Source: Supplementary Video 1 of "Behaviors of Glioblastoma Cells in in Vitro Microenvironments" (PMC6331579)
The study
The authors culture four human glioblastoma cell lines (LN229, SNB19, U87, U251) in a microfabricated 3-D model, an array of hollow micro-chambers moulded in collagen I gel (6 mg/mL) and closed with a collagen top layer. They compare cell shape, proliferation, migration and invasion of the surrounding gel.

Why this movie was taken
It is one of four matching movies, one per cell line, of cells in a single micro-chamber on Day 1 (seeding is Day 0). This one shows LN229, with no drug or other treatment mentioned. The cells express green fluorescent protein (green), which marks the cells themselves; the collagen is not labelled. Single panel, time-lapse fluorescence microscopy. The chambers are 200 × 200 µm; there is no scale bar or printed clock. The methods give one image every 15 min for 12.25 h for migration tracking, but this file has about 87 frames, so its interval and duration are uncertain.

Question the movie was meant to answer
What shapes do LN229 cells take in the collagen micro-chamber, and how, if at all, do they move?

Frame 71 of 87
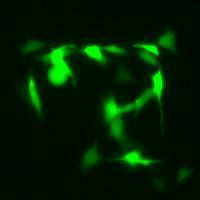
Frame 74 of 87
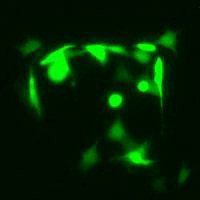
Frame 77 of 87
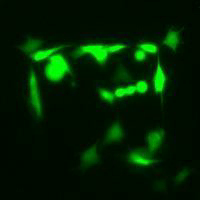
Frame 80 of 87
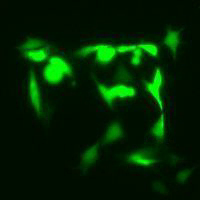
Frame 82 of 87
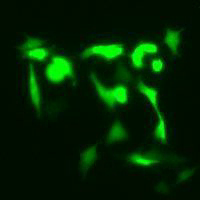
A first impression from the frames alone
Both ends of a cell-cell bridge round up together, then form a row along the old bridge line. Seen: a nearly straight bridge at frame 72 is replaced by two separate spheres at frame 74. By frame 77 there are four bodies in a nearly straight row, close to the line of the lost bridge. By frames 79-82 they have drawn into one arched mass. No link between the spheres is visible at frame 74. Known: mitotic cells can keep thin retraction fibres that help orient division and guide respreading. Inference: fibres or membrane tethers below GFP detection may have kept the bridge axis through rounding, oriented at least the inner division and drawn the cells together again. If both cells entered mitosis together, a shared trigger or sister relationship is also possible. The second division is not certain because the outer bodies look unequal.

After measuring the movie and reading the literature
Two touching cells round up together in line
In one event, two neighbouring brain-tumour cells lying end to end rounded up in the same frame, one divided and the other probably did, and the resulting bodies formed a row along the old line before bunching together.

The deciding tests cannot be done with this film: it has no membrane or chromatin marker, and links were never cut. What follows rests on one event.

That event is real, but the 'bridge' is mostly a second cell. At frame 30 it is a Y-shaped body below the inner cell. It leaves the lower-right corner by frames 56-60, is V-shaped at 64-65, and spans the gap to the wall by 72. Two wall cells persist, so the outer sphere is probably this cell (inference).

By frame 73 both cells have shortened. The inner one is a spindle at 18-19 degrees, with faint signal towards its neighbour; in frames 74-75 the gap is at background. At 76 the inner cell has split along about 15 degrees and the outer is bilobed at 20-23. At 77 four bodies form a row at 14-15 degrees, which becomes a clump by 82. Drift and splicing are excluded. Division of the inner cell is clear; that of the outer is likely only. Its products look dim and beaded at 78, and another cell in this movie rounded and respread undivided.

Why in a row? Cells in other systems often divide along their earlier or rounding-stage long axis. Here the support is mixed. Of four other LN229 cells with a readable earlier axis, one clearly aligned, one was intermediate and two did not. Even the inner cell's bright body was not elongated along the bridge at frames 70-72; the match appears only at 73. So long axis, hidden fibres and chance all remain open.

Why together? I counted six rounding onsets in frames 73-87. A simple simulation gives 15-19% for some neighbouring pair to coincide, or 8-11% under a sparser assumption. Coincidence is plausible but not shown. Sister cells could also explain it: the likely pair lies together early on, and sister cycles correlate in leukaemia cells. No birth was filmed.

Why did they gather? In one of two closely followed dish divisions, separated daughters pulled back into a clump without a visible earlier link, so a tether is not required, though that case involves sisters only.

No other movie repeated the pairing, but only one of four shows clear divisions. The source passages and Figs 2 and 4 do not report it; Figs 1, 3, 5 and 6 were not opened. The nearest paper, on division axis in collagen, studied isolated cells. What is new is a single pair of touching cells, enough for a note and no more.

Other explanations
1. Hidden retraction fibres or tethers keep the axis and draw the cells together (about 25%). For: tapering tail and residue at frame 73; the weak axis count leaves room for a local cue; fibres guide spindle and respreading in other cells. Against: gap at background in 74-75, but this image could not resolve such fibres, so it is weak.
2. Sisters with matched cycles (about 35%, compatible with the best reading). For: the likely pair lies together from early frames; sister cycles correlate in leukaemia cells. Against: no birth filmed; early identities uncertain.
3. Signal through the contact triggers both mitoses (about 6%). 1 event; coincidence not excluded.
4. Outer body did not divide but blebbed or died (about 20%). For: dim and beaded at frame 78; another cell was round for about 9 frames (19-27) and respread undivided. Against: bilobed at 76, four bodies at 77.
5. Chance alignment (about 25%): one event picked because it looked striking; two of four other cells did not align.
6. Splice or drift (<3%): a check. Projection may straighten the row.
Rivals overlap, so the figures do not sum to one.

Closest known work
Nearest, passages read: PMC4872764. In 3D collagen, the pre-division long axis predicts the division axis (R2 = 0.993, elongated HT1080); most cells withdraw protrusions and most elongated mitotic cells showed no residual fibres. Same: collagen, axis question. Differs: isolated embedded cells that stay elongated; ours round up in a hollow chamber and touch. The authors leave cell-cell interactions for future work. Left as new: one pair of touching LN229 cells rounding in one frame and forming a row.
PMC7521479 (passages read): interphase axis passed to the spindle without fixed physical memory; single HeLa cells.
PMC4910015 (passages read): edge retraction during rounding correlates with spindle axis; 2D.
PMC7614879 (passages read): retraction fibres guide spindle and respreading; MCF10A.
PMC6303304 (passages read): sister cycle durations r = 0.85; leukaemia cells.
Not opened, abstract openings only: PMC5216124, E-cadherin contacts orient division; PMC12193269, the prometaphase axis predicts spindle orientation better than the interphase axis, which would suit frame 73.
Searches for nanotube-linked or synchronised glioma mitoses returned no such pair.

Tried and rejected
Residual link: present at frame 73, at background in 74-75. Automatic axis of the top division failed because boxes caught other cells; judged by eye. Integrated intensity rises but is confounded by saturation and neighbours; not used. Thin-thread bridge: rejected on tracing it to a cell body. Rounding as proof of mitosis: rejected. Long-axis rule as a sufficient explanation: downgraded after counting 1 clear, 1 intermediate, 2 against among 4 other cells. Not run: a blind count of rounding onsets, and division angles in the other dish movies; no calls remain.

